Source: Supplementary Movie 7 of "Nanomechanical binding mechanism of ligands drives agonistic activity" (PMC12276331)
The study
The authors compare subclasses of the human anti-CD40 antibody ChiLob 7/4, and the trimeric natural ligand CD40L, in how they bind the receptor CD40. They use force measurements on living cells and high-speed atomic force microscopy (HS-AFM) of purified molecules.

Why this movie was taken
To watch a single antibody with receptor in real time. It shows one hIgG2B, from a sample pre-mixed with the soluble extracellular part of human CD40, on mica in buffer at pH 7.4. There are no cells and no fluorescence; in HS-AFM, brighter normally means higher. The authors drew a Y-shaped outline for the antibody's Fc region and two Fab arms. In their key, purple symbols mean an arm bound to hCD40 and white means unbound. The key mentions only circles, but the frames show diamonds and a circle; diamonds are probably Fab ends and the circle Fc. The black arrow, dashed purple ellipse and white cross-lines are not explained. Single panel; 8 frames, clock 0.000 to 2.387 s (about 0.34 s apart if even); scale bar 10 nm.

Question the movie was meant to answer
How do the parts of one antibody behave over time when CD40 is present?

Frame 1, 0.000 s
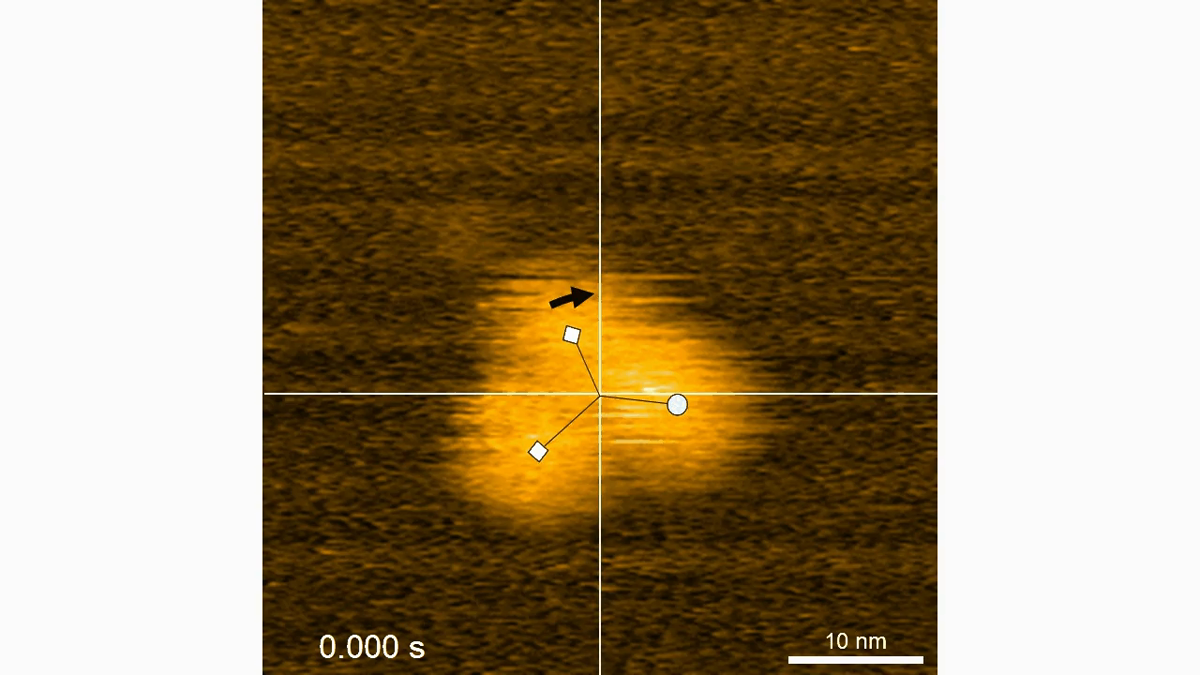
A single anti-CD40 antibody lies on mica, its Fc and two Fab arms spread into a three-lobed particle roughly 20 nm across, about right for an IgG broadened by the scanning tip. Each Fab carries an antigen-binding site at its far end, and the hinge sets how freely the arms swing relative to the Fc. From other work, hIgG2B is the form whose hinge disulfides are rearranged to tie both Fabs close to the hinge, making it compact and comparatively rigid. CD40 on immune cells signals when clustered, normally by trimeric CD40L; two-armed antibodies can also bring receptors together, and restricted hIgG2 hinges are associated with strong agonism. Here soluble CD40 cannot signal, so the experiment probes only arm movement and receptor engagement.

At this moment the authors mark both Fabs as unbound. One Fab and the Fc form the fuller lobes, while the other Fab, beside the arrow, ends in a ragged, streaked edge. Because the tip builds the image line by line, this probably means something moved there during the scan: the arm itself or a loosely associated CD40. The frame alone cannot separate these, and a small receptor could be hidden in the blurred outline.

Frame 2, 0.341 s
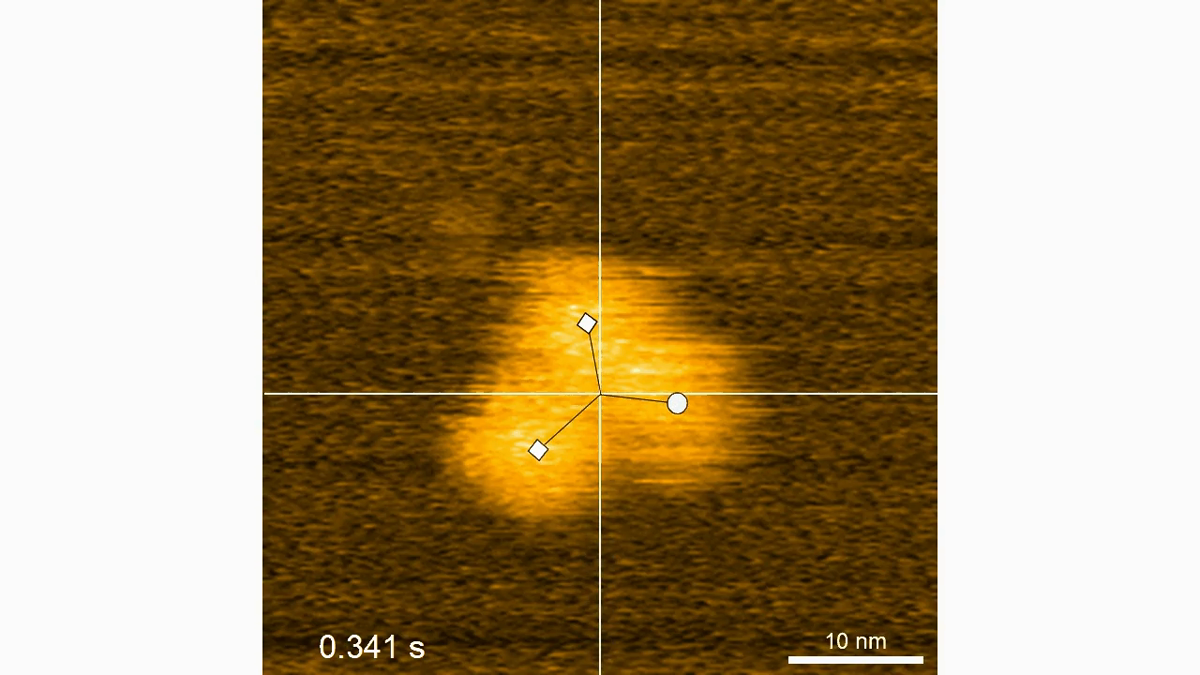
One unbound Fab pivots at the hinge toward the Fc while the other Fab and the Fc hold their places. By the authors' outline it swings about 15°, moving its end by 1 to 2 nm. That matches the direction of the earlier arrow, which therefore probably marked this swing. The lobe's material also shifts the same way, and its torn edge has become a fuller, higher lobe, which favours arm movement over a passing receptor as the cause of the streaks.

Thermal motion probably drives the swing, although tip contact could nudge the arm. In solution, Fab arms reorient in well under a millisecond; adhesion to mica probably slows this one into steps visible at 0.34 s. So even this restricted hinge leaves some play in one arm.

Both Fabs are still marked unbound. A faint, low patch a few nanometres beyond the swinging Fab, hazy before and now more compact, could be CD40 on the mica, but nothing here identifies it.

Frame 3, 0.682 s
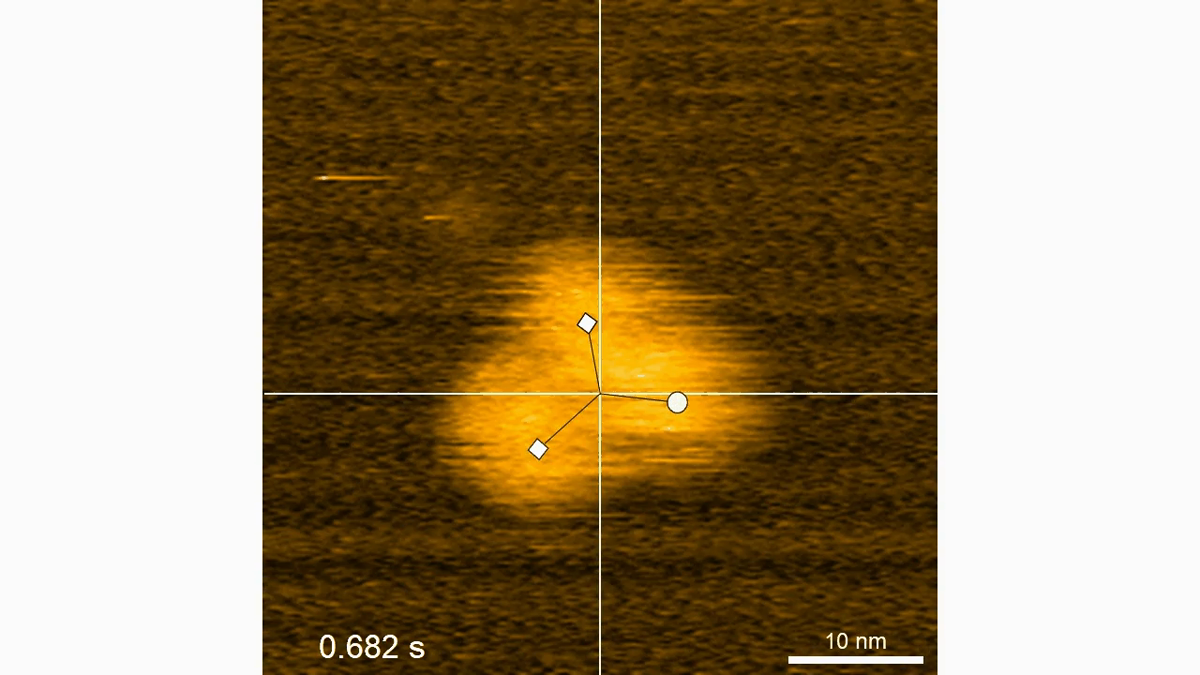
The antibody holds its new pose: the authors' outline keeps both Fabs and the Fc at essentially the same angles, so the earlier swing was followed by a pause rather than continued rotation. The swung Fab has probably settled into another weak contact with the mica, with the hinge resisting further travel. Its flanks are ragged again and slightly lower, which suggests small, fast wobbling. Streaks without a net swing also mean that ragged edges alone are weaker evidence for arm rotation than I suggested.

Beyond this Fab, the faint patch persists but is more diffuse, and two very short-lived features appear, one at the patch and one farther out. Each spans about a single scan line, so whatever the tip met was there only briefly. Mobile soluble CD40 could do this, but so could a loose fragment or a momentary tip disturbance. Both Fabs remain marked unbound, and nothing joins the antibody.

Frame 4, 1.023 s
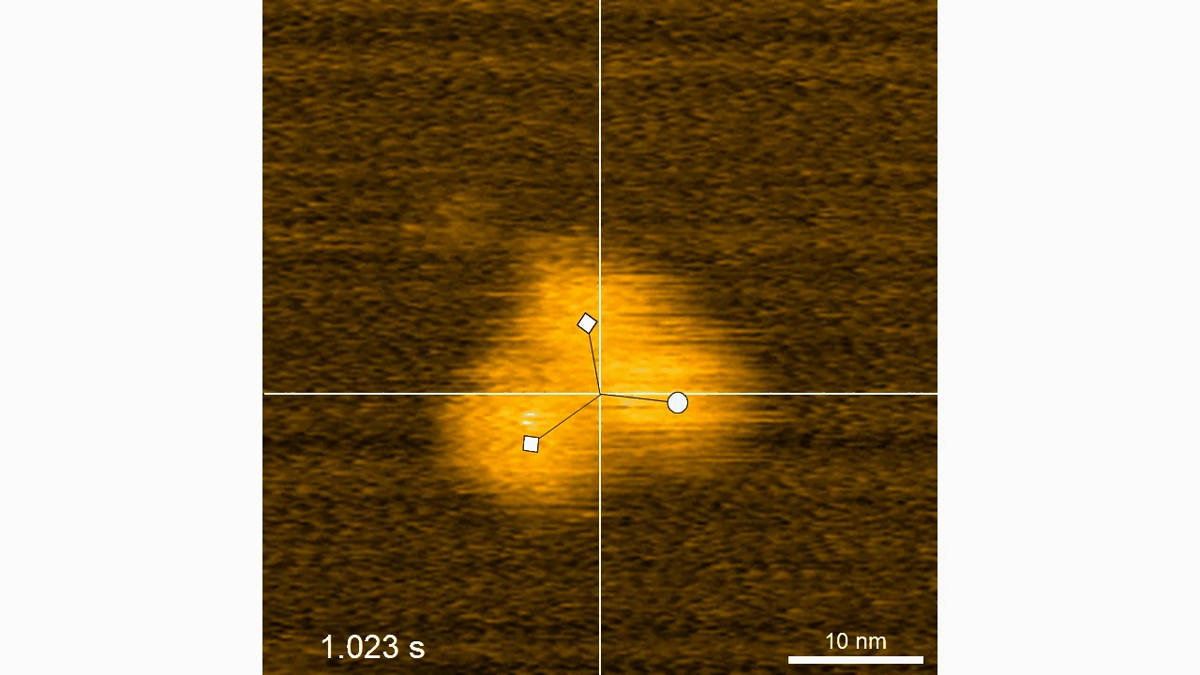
The antibody's previously still Fab now shifts slightly, while the Fab that swung earlier and the Fc keep their poses. In the authors' outline this second arm turns only 5 to 6° away from the Fc and its end moves about 0.6 nm. Its lobe barely changes outline, so the turn is close to what the image can resolve. The clearer change is that the notch between this Fab and the Fc opens as the Fc's streaked flank loses height. Small rocking of either domain on the mica could do that, as could reduced tip disturbance there.

If the turn is real, both arms have some play at the hinge and need not move together. Two brief high points near this Fab's end might be a domain lifting, but they span only a line or two and cannot be read as an arriving CD40.

Both Fabs remain marked unbound. The faint patch stays put beyond the first Fab, while the brief features near it are gone. That favours something weakly adsorbed over freely moving receptor, though its identity is still unknown.

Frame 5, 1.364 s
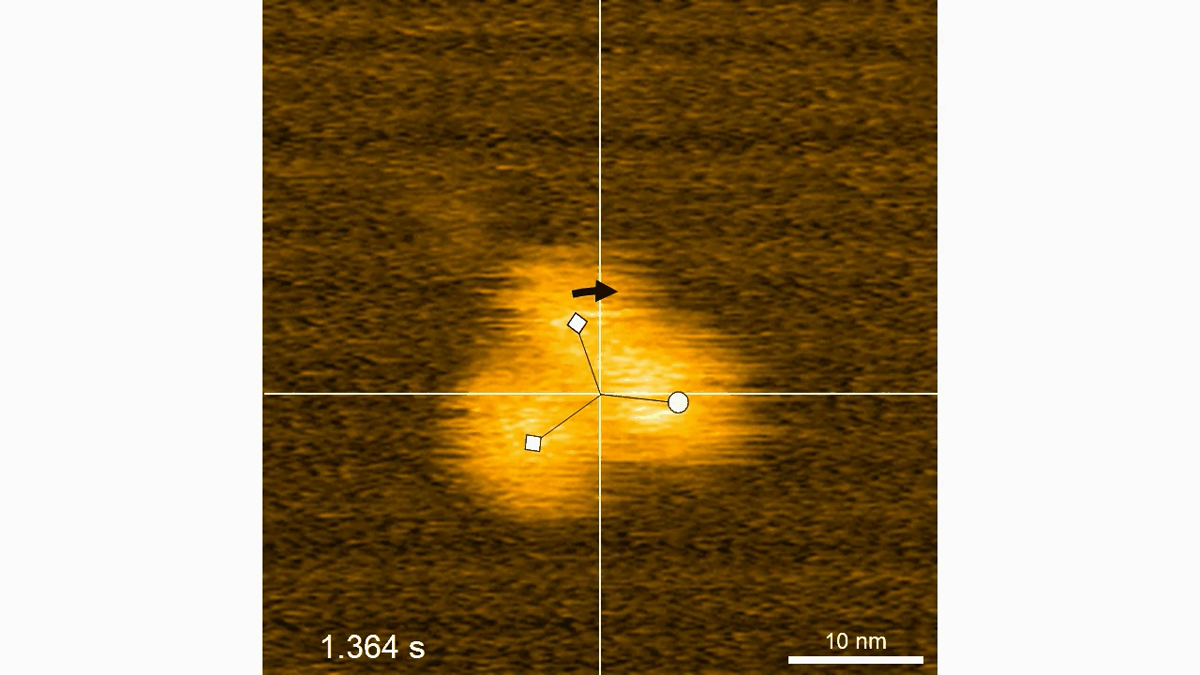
The first Fab swings partway back, away from the Fc, while the second Fab and the Fc hold their angles. In the authors' outline it turns about 8°, roughly half its earlier swing, and its end moves about 0.7 nm. That is small, but the lobe agrees: it retreats on the side facing the Fc and spreads on the other. Reversing direction fits thermal rocking between weak mica contacts about a hinge with limited play, better than a steady pull one way, though the tip could still nudge the arm.

The new arrow points toward the Fc, opposite to this movement. Since the first arrow preceded a swing, this one probably marks the next.

The hinge-side part of the Fc, and to a lesser extent both Fabs, now stand higher. A domain may have tilted up, but a change in tip tracking could do the same. Both Fabs remain marked unbound. The patch beyond the first Fab still lies in the same place at about its earlier height, which fits something resting on the mica; it has not joined the antibody.

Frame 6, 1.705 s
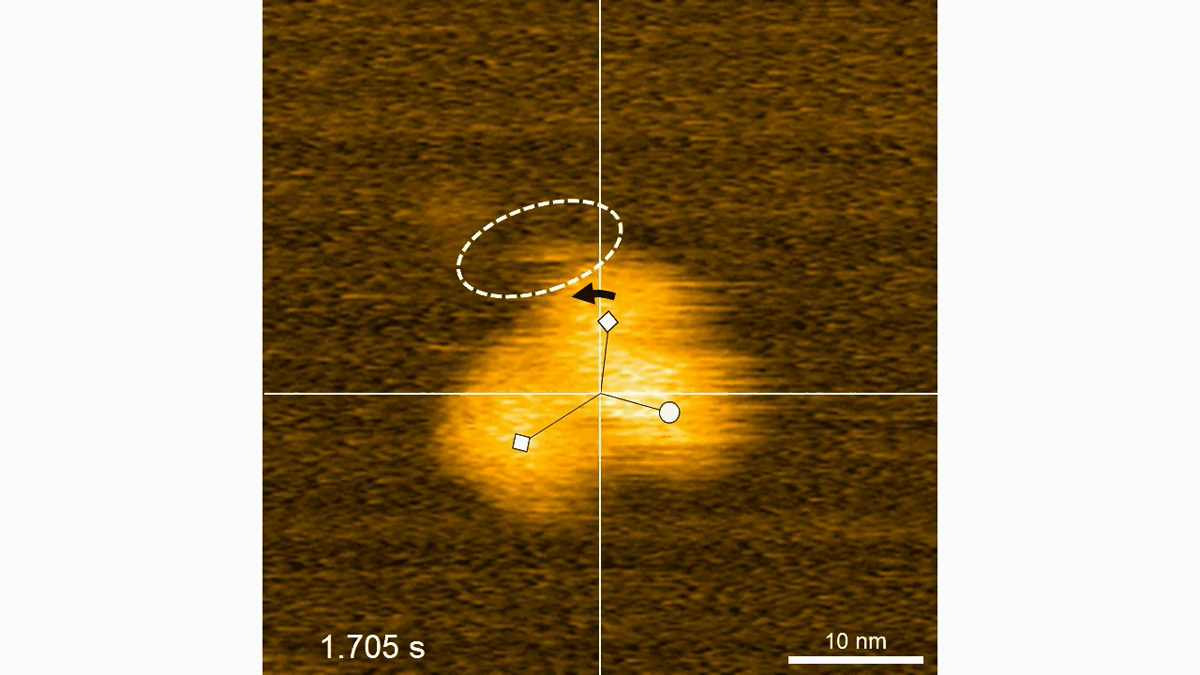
The first Fab makes its largest swing so far, back toward the Fc. In the authors' outline it turns about 24° and its end moves just over 2 nm, as the last arrow predicted. Its lobe moves about as far, leaving the far side and filling in on the Fc side. The Fc is drawn about 9° away from the approaching arm, but its lobe shifts by less than half a nanometre, so it is uncertain whether the hinge passes any motion on. The second Fab barely changes angle. Reversals of this size fit a mobile arm rocking between weak mica contacts more than a locked hinge.

Low streaks remain at the side of the first Fab's tip, where the authors place a dashed ellipse in their unbound style. They probably mean a nearby, unattached CD40. However, the streaks lie in space the arm has just left, which stood higher in the last frame while the Fab lay there. Brief excursions of the Fab could therefore cause them, and nothing new need have arrived. The faint patch persists just outside the ellipse. Both Fabs remain marked unbound, and the reversed arrow probably marks a return swing toward the outlined spot.

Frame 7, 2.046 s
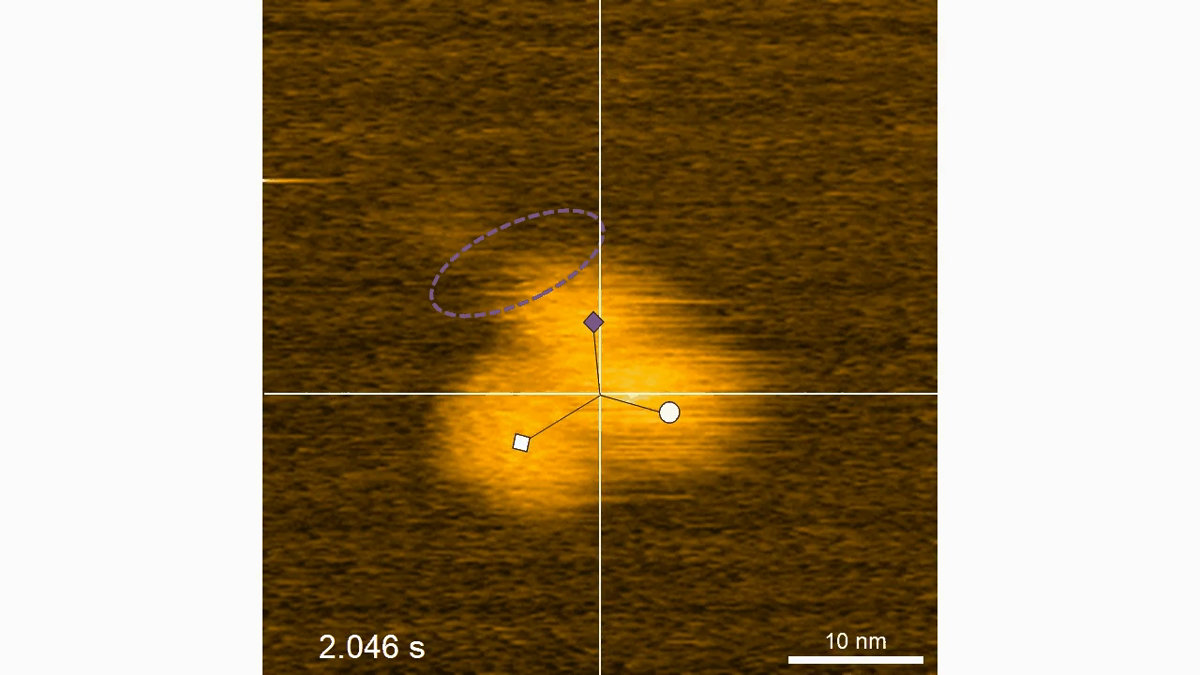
The first Fab swings back away from the Fc, toward the feature beside its tip, and the authors now mark that arm and the dashed ellipse as CD40-bound. In their outline the arm turns about 10° and its end moves just over 1 nm, as the last arrow predicted, while the second Fab, still unbound, and the Fc hold their angles.

The Fab's lobe fills in on that side, moving somewhat farther than the outline, and the faint, separate streaks of the last frame merge with it into a fuller shoulder over the gap between the Fabs. This fits hinge play carrying an arm, probably by thermal motion, to a receptor lying within reach. The ellipse's change of style shows that the authors read it as CD40.

The image alone is weaker evidence. Most of the ellipse is low, and before the swing toward the Fc the unbound Fab filled this space just as much, so the shoulder could be the Fab itself with no receptor added. One frame also cannot separate binding from chance contact. The faint patch stays beyond the ellipse. The Fc's raised hinge-side part has dropped, through settling or altered tip tracking.

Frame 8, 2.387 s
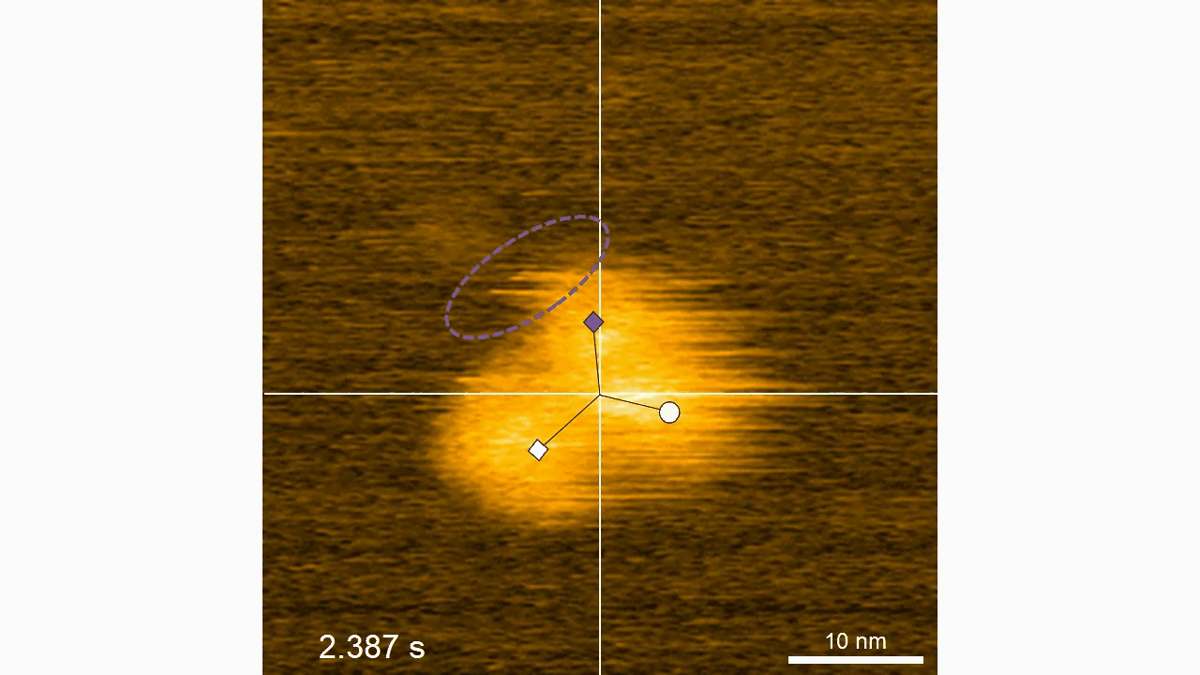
The authors keep the first Fab marked CD40-bound for a second frame with its angle unchanged, but its lobe does not hold the contact pose. The lobe shifts about 1 to 1.5 nm back toward the Fc, retreating on the side facing the ellipse, and it ends between its last two positions. Slower tip tracking could stretch the streaked Fc side, yet would not readily explain the retreat. If CD40 is attached, the arm is probably still rocking at the hinge or beginning to pull away.

The unbound second Fab is drawn swinging about 11° away from the first, its end moving about 1.4 nm. Its lobe follows by only about half a nanometre, and the other lobes shift the same way by about as much, so the image does not support a separate turn. Whether the free arm still moves while its partner is bound stays open.

The ellipse shifts about 1 nm and tilts more steeply, as a loosely held receptor pivoting at the Fab tip might. Yet most of it remains low, and the fuller shoulder has given way to short streaks, so mobile CD40 or a flickering Fab edge both fit. Two frames give contact of about 0.3 s by the authors' marking, not stable binding. The whole antibody reads higher, which is probably changed tip tracking.

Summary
An IgG joins two antigen-binding Fabs to an Fc through a hinge. How freely the hinge lets the Fabs move affects how the antibody can reach and bring together CD40 receptors. Here one hIgG2B stays three-lobed on mica throughout. By the authors' outline, its first Fab does most of the moving. It swings about 14° toward the Fc by 0.341 s, pauses at 0.682 s, goes partway back by 1.364 s, then swings about 24° toward the Fc by 1.705 s. The authors then outline low streaks beside its tip as apparently unattached CD40. By 2.046 s the Fab has turned about 10° back toward them and is marked bound, and it keeps that marking at 2.387 s, although its lobe has by then moved back toward the Fc. The second Fab stays unbound, with small outlined turns and one of 11° in the last frame that its lobe does not support; the Fc is drawn about 9° round once. Thermal rocking between weak mica contacts probably drives the swings, though the tip may contribute: in another system, high-speed AFM scanning broke even streptavidin–biotin bonds (PMC7496922).

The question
The movie answers partly. The parts move unequally: one Fab swings back and forth (0.000–0.341 s and 1.023–2.046 s), while the second Fab and the Fc mostly hold their angles. The larger swings of the first Fab have support in its lobe, but turns of 5–7° are near the resolution limit. The authors' reading is that the mobile Fab meets one CD40 (1.705–2.046 s) and keeps it at 2.387 s, while the other stays free. The images do not show a receptor arriving or attaching: the outlined space is mostly low, and the unbound Fab filled it as much before the swing at 1.705 s, so streaks and shoulder could be the Fab's own edge. Two bound frames in one molecule cannot show whether CD40 changes arm motion.

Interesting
1. The two Fabs of one antibody cover unequal ranges, about 30° against 11° in the outline. The hIgG2B hinge could be asymmetric, or mica may grip one arm harder. The asymmetry is moderately certain, its cause unknown. Many molecules in different orientations, on different surfaces and at different tip forces, would separate these.

2. Outline and image part company at 2.387 s. The bound Fab is drawn unmoved, yet its lobe shifts about 1 to 1.5 nm toward the Fc; the free Fab is drawn turning, yet its lobe moves only with the rest of the particle. CD40 may leave the bound arm mobile, or the contact may be ending; confidence is low. Fitting lobe positions directly over longer recordings, before and after binding and with CD40 absent, would test this.

3. A faint patch lies a few nanometres beyond the first Fab at similar height in all eight frames, and ends up next to the ellipse. In Supplementary Movie 4, the authors circle a similarly low, separate patch beyond a Fab as CD40, marked bound and later unbound. This patch could therefore be adsorbed CD40 within the arm's neighbourhood, but it could be debris; confidence is low to moderate. Antibody-only and CD40-only controls, or a height-tagged CD40, would help.

